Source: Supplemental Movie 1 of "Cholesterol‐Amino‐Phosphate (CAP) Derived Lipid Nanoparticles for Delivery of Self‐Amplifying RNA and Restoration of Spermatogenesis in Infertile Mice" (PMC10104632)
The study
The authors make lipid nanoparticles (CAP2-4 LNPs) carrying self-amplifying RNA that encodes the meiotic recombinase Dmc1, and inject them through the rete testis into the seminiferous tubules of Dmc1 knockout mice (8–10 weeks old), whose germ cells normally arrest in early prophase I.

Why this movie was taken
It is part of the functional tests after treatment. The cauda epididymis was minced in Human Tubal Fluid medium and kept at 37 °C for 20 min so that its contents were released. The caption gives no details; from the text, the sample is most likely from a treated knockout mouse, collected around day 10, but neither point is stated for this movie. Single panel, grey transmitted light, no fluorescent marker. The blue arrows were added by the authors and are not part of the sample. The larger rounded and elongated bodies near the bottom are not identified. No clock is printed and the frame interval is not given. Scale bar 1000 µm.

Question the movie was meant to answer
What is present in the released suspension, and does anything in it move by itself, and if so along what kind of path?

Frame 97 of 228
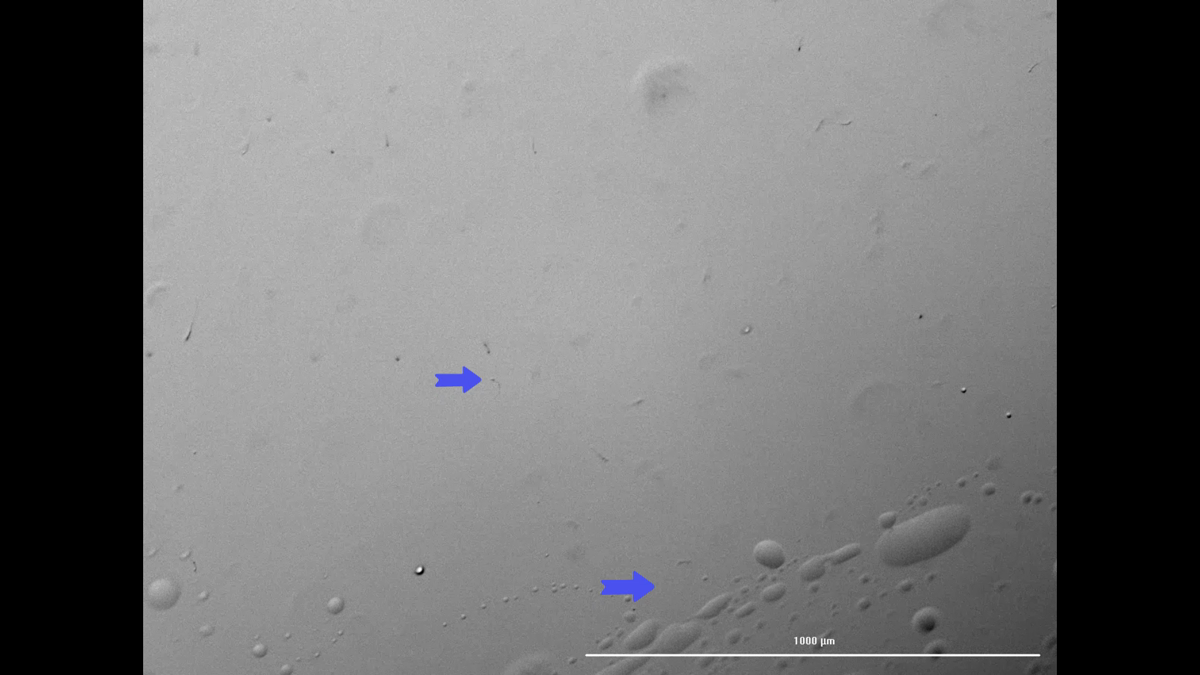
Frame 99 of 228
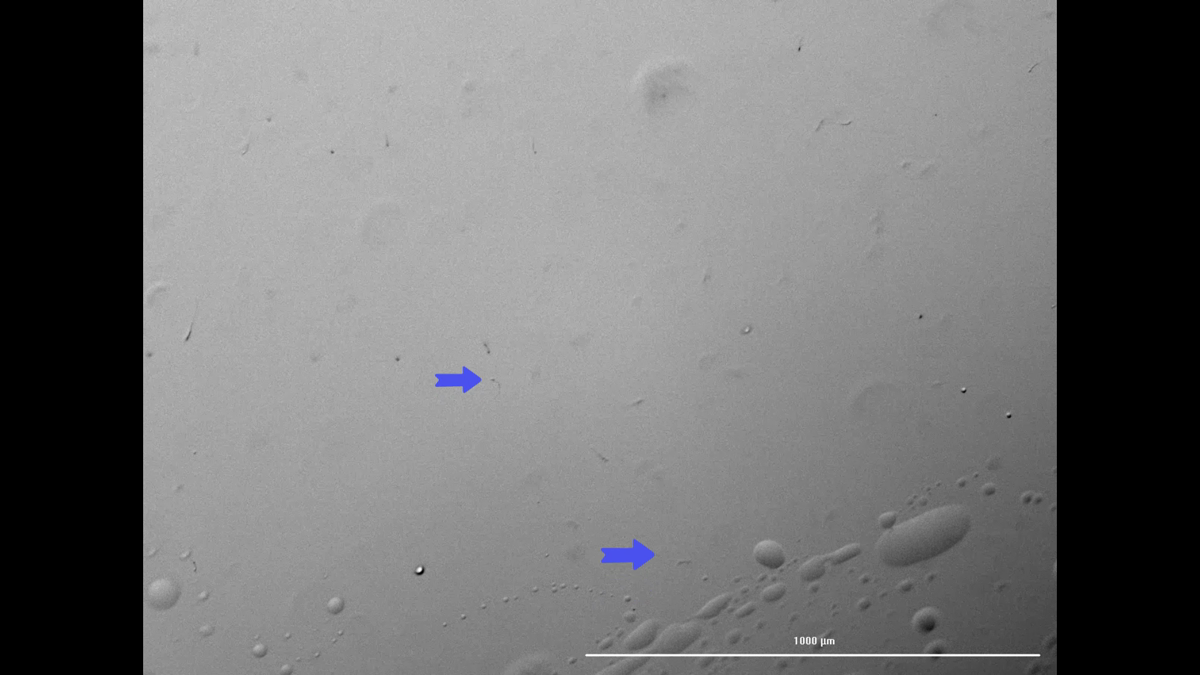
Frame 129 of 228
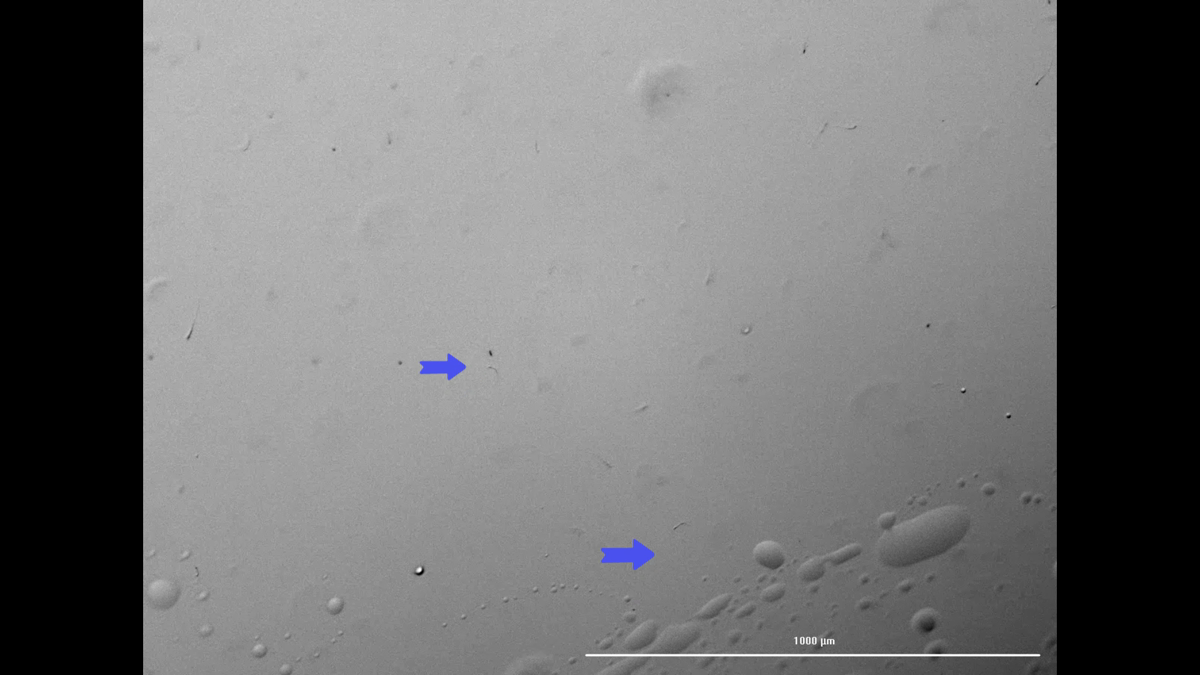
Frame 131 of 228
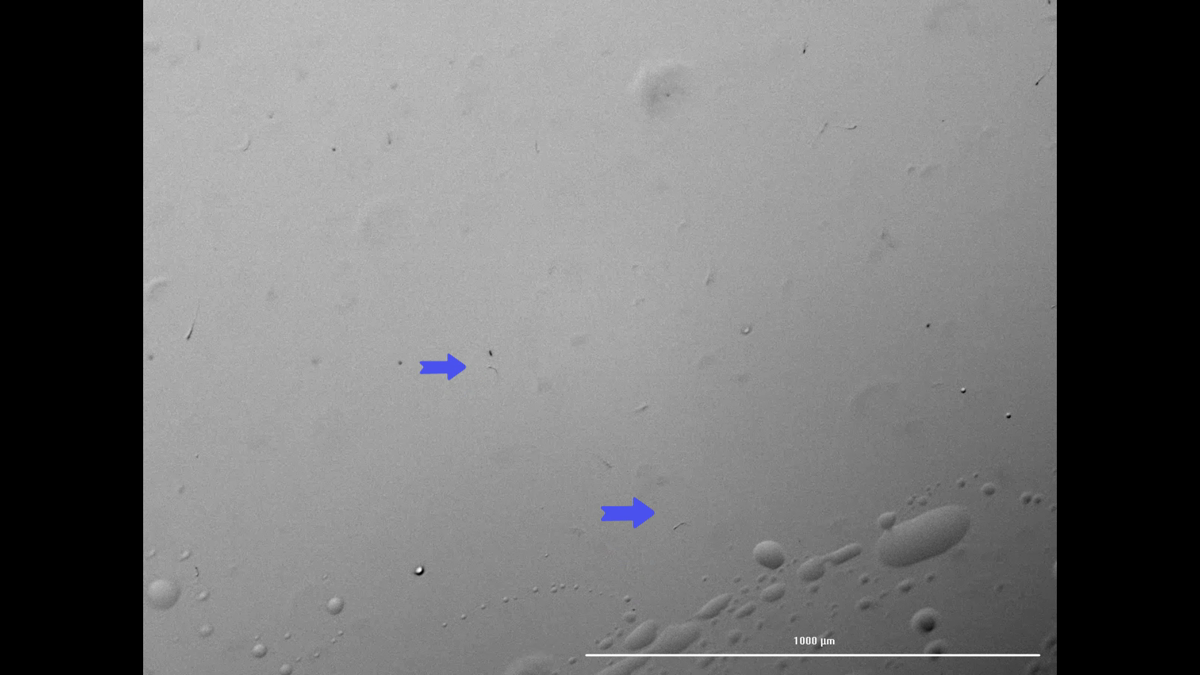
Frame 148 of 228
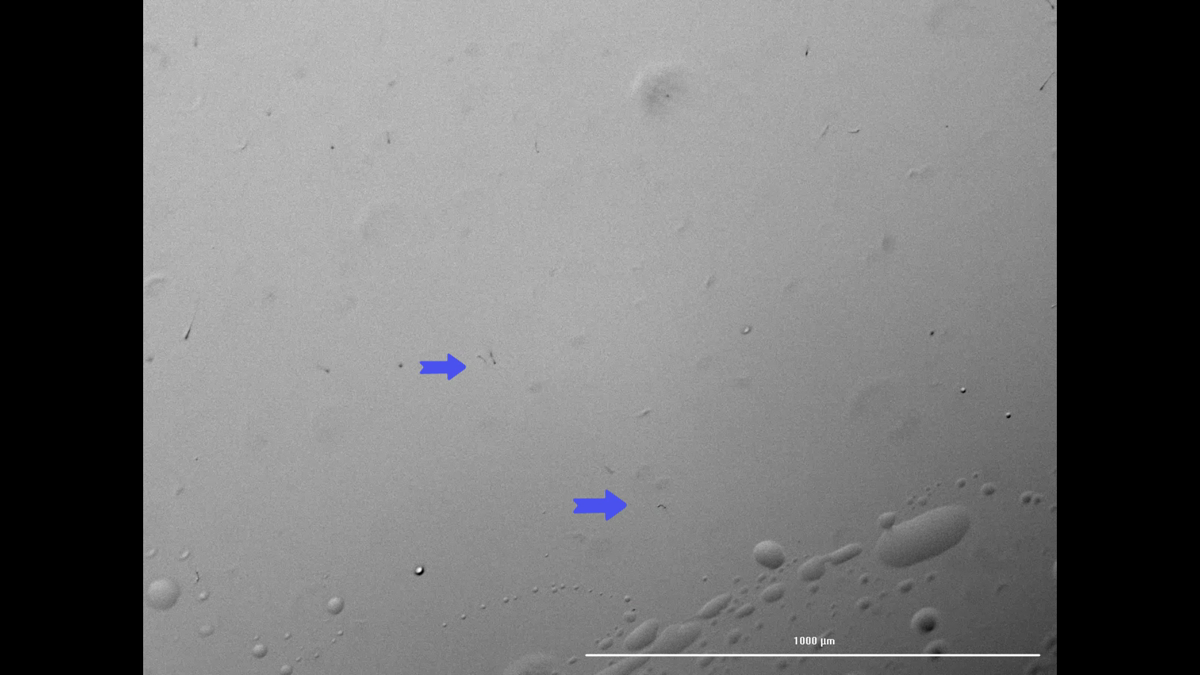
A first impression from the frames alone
Sperm-like cell leaves the droplets, makes a smooth U-turn and returns, almost unaffected by changes in the current. Frames: the cell leaves the droplets, slows and curves at about frames 158-193, then heads back. Free bodies are meanwhile carried up to 40-75 µm per view, and in some views the cell moves opposite to them. Inference: it swims near a surface in slow fluid and turns through asymmetric flagellar bending. A circular path beside a wall is known for sperm, but here the turn begins only after a nearly straight run, so the steering may have changed. The main weakness is identity: at frames 171-193 the cell crosses a blurred body and becomes faint, so the outward and return legs could belong to two cells.

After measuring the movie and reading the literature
A sperm swims out, turns, and comes round
One of four marked sperm-like cells swims nearly straight, then turns clockwise and heads partway back by its own motion; mouse sperm are already known to do this.

One of the four cells arrowed in the two movies makes a real turn. It can be followed in all 23 distinct views from frame 60 to 222. It leaves the droplets almost straight, bowing slightly left, then swings clockwise by about 165° on an arc of roughly 50-75 µm radius, slowing at the bend. It ends 132 µm from the nearest large droplet's centre, so it comes partway back rather than returning. The other three differ: the first arrowed cell in this movie bends left by about 83°, and the two in Movie 2 run nearly straight.

The current does not make the turn, which survives four separate estimates of drift. How little the current moves the cell is less certain. Drift is usually 5-6 µm per view, with a few jumps of 41-48 µm, so the 40-75 µm first reported is the exception. Over all steps the cell follows field drift with a slope of only 0.12-0.13, while a nearby free body follows it at 0.76-0.92. But without three jump steps the cell's slope rises to 0.37-0.59 and the intervals are wide. The cell clearly did not go with the largest jumps, once moving directly against one; ordinary drift may still carry it. The claim of near independence is therefore not kept.

Two cells could have been joined at the blurred body. Only one view is truly merged, the bend begins earlier, and the positions there are predictable; one later step is slightly less so, and the arrow hides part of the scene. A swap is unlikely but not excluded.

What makes the cell turn is untested, since beat, head side, depth and time cannot be read. No special signal is needed: mouse cauda sperm released for 20 minutes swim straight while rolling, circle when not rolling, and switch bending sense spontaneously after a roll; related work agrees.

The source paper already states that sperm in these movies swim "in a straight line or large circle". Its figures of sperm, testis and epididymis contain no paths. This cell may be the paper's circle, which is inference. What is left as new is one example, probably from a treated knockout, and without a wild-type movie it says nothing about whether rescued sperm steer differently.

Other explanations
1. Two cells swapping at the crossing, about 7%. For: 170 is merged, the arrow covers ground at 178-193, and the 185-193 prediction error (11.4 px) is just over the outward maximum. Against: 163-185 errors are ordinary, no second mover was detected within 45 px in 163-185, and the bend has begun by 148-163.
2. Current carries the cell round, about 2%. For: without the jumps the coupling could be high. Against: net drift over 148-222 is small or not curved enough, and the turn survives every correction. Drift at the cell's own depth was not measured.
3. Triggered steering by a calcium, chemical or droplet cue, about 3%. For: straight run, then return toward droplets. Against: one cell, no known cue, beat unresolved; spontaneous switches suffice.
4. Collision or brief tethering at the blurred body, about 3%. For: slowing at 148-163 within 10-20 px of it. Against: the body is out of focus and the arc continues to 222.

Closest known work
PMC4354980 (opened at matching passages), nearest: mouse cauda sperm, 20 min release; rolling gives linear paths, non-rolling gives circles, sparse rolling spontaneously switches clockwise and counter-clockwise. Same: species, sperm source, straight and curved paths, change of bending sense. Different: wild-type C57BL/6J mice, head side and beat resolved. Left as new: only that one cell, probably from a treated Dmc1 knockout, shows such a path.
PMC9502204 (opened at matching passages): absence of rolling gives circular paths; left-cheek-down sperm circle clockwise.
PMC6023239 (abstract only): alternating rolling in mouse sperm.
PMC8387022 (abstract only): rolling lets bovine sperm progress despite an asymmetric beat.
PMC10104632 (source, opened): straight line or large circle.

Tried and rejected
Repeated frames: removed. Frame shift: 1 px or less after frame 38. Advection as cause of the turn: rejected by four drift corrections. My first drift correction missed the return jump at 200-207, and the a check slope used a mixed series (patch value for that one step); both were redone with each estimate. "Almost unaffected by the current": not kept, since dropping three jumps raises the slope to 0.37-0.59 with wide intervals. "No turn in the first arrowed cell", judged by eye before: corrected to an 83° left bend. Swap: unlikely, not excluded. Absolute speed: not given, no clock.

